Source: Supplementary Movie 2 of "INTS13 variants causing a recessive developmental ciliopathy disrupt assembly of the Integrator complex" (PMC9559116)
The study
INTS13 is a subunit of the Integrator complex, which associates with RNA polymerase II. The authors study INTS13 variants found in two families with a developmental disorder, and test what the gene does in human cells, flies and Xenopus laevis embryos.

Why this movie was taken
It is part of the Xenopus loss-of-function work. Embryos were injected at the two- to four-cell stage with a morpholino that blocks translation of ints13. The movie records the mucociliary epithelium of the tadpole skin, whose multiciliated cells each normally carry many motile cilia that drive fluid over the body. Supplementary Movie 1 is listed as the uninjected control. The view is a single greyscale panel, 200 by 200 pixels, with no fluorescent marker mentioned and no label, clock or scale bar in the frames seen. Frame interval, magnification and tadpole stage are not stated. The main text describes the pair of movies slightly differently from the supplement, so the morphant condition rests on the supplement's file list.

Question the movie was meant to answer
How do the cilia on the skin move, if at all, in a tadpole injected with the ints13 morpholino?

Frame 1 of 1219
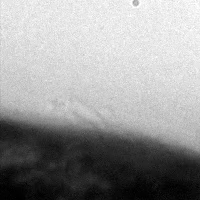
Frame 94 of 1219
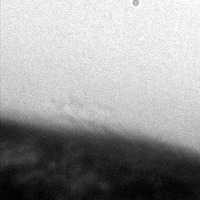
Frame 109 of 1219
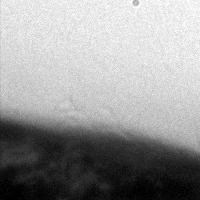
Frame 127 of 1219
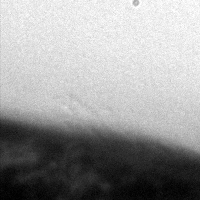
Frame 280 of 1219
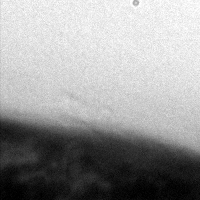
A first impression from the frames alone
Beating and nearly motionless cilia coexist in one tuft throughout the movie. Seen: the outer end of one slanted bundle stays in almost the same place (for example 279, 557, 739, 1045, 1198), while neighbouring cilia move between low bends and far-reaching extensions. Known: motile axonemes of one multiciliated cell normally beat together, and complete loss of dynein arms usually affects all of them. Inference: the fault may act on single cilia or on one of two adjacent cells. Mosaic morpholino dose, uneven motor assembly, misoriented basal bodies or mucus tethering could each cause this. Nothing in the movie shows that Ints13 loss is the cause.

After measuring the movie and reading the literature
One ciliary strand lingers while neighbours move
In one frog tadpole treated to block ints13, a strand in a tuft of skin cilia lingers near one place for long stretches while nearby cilia keep moving, but it is not held throughout and part of what looks fixed is a pair of stationary marks that stay when the strand is gone.

Skin cilia of a normal Xenopus tadpole sweep together. The first reader saw, in a tadpole listed as an ints13 morphant, one slanted bundle whose outer end hardly moved while its neighbours beat, and suggested a fault in single cilia or in one of two cells.

What counts against this comes first. The strand is not still throughout: with standing marks removed it is detected in 66-80% of frames, and it fades or leaves, for example at frames 280-358. Its longest hold is no longer than shuffled frames give when smoothed, so clear-cut stalls are not proven. Slow change is also strong elsewhere in the tuft. All this is one strand, one tuft, one morphant movie.

The core survives. A dark strand returns to nearly the same line for long stretches while the region beside it flickers. With the movie's mean removed, its zone changes slowly, four times more than shuffled frames do; the single uninjected control shows no such slow component and instead a sharp periodic signal. In 12 of 12 held stretches the neighbouring cilia were moving.

Part of the apparent fixity is not the strand. With the shaft away, a short vertical bar stays where its 'outer end' was placed, and a hook stays to its right. The hook fluctuates no more than empty water and kept within about 0.2 px while deep tissue slid more than 1 px, as a dust spot did. A mark on the optics or still debris is the simplest reading; I could not separately follow the skin surface, and the bar's own displacement is uncertain.

The best reading is a cilium or small bundle lingering in a sparse, poorly coordinated tuft, about 55%. Mucus tugged by its neighbours and repeated passage through one posture or focal plane remain real rivals. A permanently dead cilium fits poorly, because the strand goes and returns. Whether one or two cells are present, what dose they received and whether motors are altered needs cell borders, tracer, axoneme and dynein staining and more tadpoles, none available. The reader was right that nothing here ties the strand to Ints13 loss.

The paper already describes slow, erratic and uncoordinated beating, and its SEM shows fewer, disorganised cilia. Held and moving cilia side by side are not reported there. The nearest opened work, on RPGR, documents static, restricted and mixed beating in human airway cells. What remains is one unreplicated instance of a known kind, and a warning that stationary marks here can mimic immotile ciliary tips.

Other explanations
1. Mucus strand or debris caught in the tuft and tugged by beating cilia (about 22%). For: slow wander, step near frame 1125. Against: it lies along the line of the cilia and returns to the same posture; not decisive.
2. Projection and optics (about 18%): cilia passing repeatedly through one favoured posture, or a shaft leaving focus, with fixed marks as a false tip. For: marks remain; contrast fades as well as moves; longest hold within chance. Against: slow power four times shuffled.
3. Two adjacent cells of different dose, or a permanently dead rigid cilium (about 5%). For: fits coexistence. Against: strand fades or leaves and returns; cell borders not visible.
Splice or jump near 1125 and 1192: no outlying tissue change there. Slow tissue drift (1-2 px) is present and can add some slow power in the strand zone; it was not subtracted. Whether the marks are on the optics or are still debris is unsettled, because sideways motion of the skin surface was not measured separately.

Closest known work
Nearest, opened: PMC13178666 (RPGR, passages): human airway cells with static, restricted, rigid and uncoordinated beating, a mixture of slow and fast cilia in two patients, and heterogeneity among cells. Same: mixed motility. Differs: other gene and tissue, measured per cell. Left as new: one unreplicated strand that lingers beside moving cilia in an ints13 morphant tuft.
PMC9559116 (source, opened): same movie, erratic or absent beating, not resolved within a tuft.
PMC3753302 (CCDC65, passages): stiff, dyskinetic cilia with normal ultrastructure; fast, not a held strand.
PMC12755065 (Lrrc56, passages): Xenopus knockdown loses distal outer dynein arms; possible mechanism only.
PMC11208920 (DNAAF6, passages): Xenopus morphants lose ciliary flow.
PMC9448326 (GJA1, passages): Xenopus ciliary depletion; no matching beat result in the passages.
PMC5531833 (search only): coordinated ciliary arrests in an annelid, unlike a single strand.

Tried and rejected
Discrete stall bouts: longest hold not beyond shuffled frames when smoothed, borderline unsmoothed. Whole-tuft slow/fast switch: not supported, circular-shift p 0.51 and 0.38. Brute-force line search: slow line changes largest 2.16 (morphant tuft), 1.11 (control tuft), 0.68 (control water), 0.35 (morphant water); the largest morphant lines lie in the lower tuft, so slow change is not special to the named strand. First drift estimate of 0.35 px was replaced by filtered registration checked with a synthetic shift. Matching the camera pattern between movies: weak (0.38), would place the marks outside the control frame, so untestable. Beat frequency in Hz: no clock. Held and lost stretches use the same series as the subtracted mark image, so fractions are approximate.

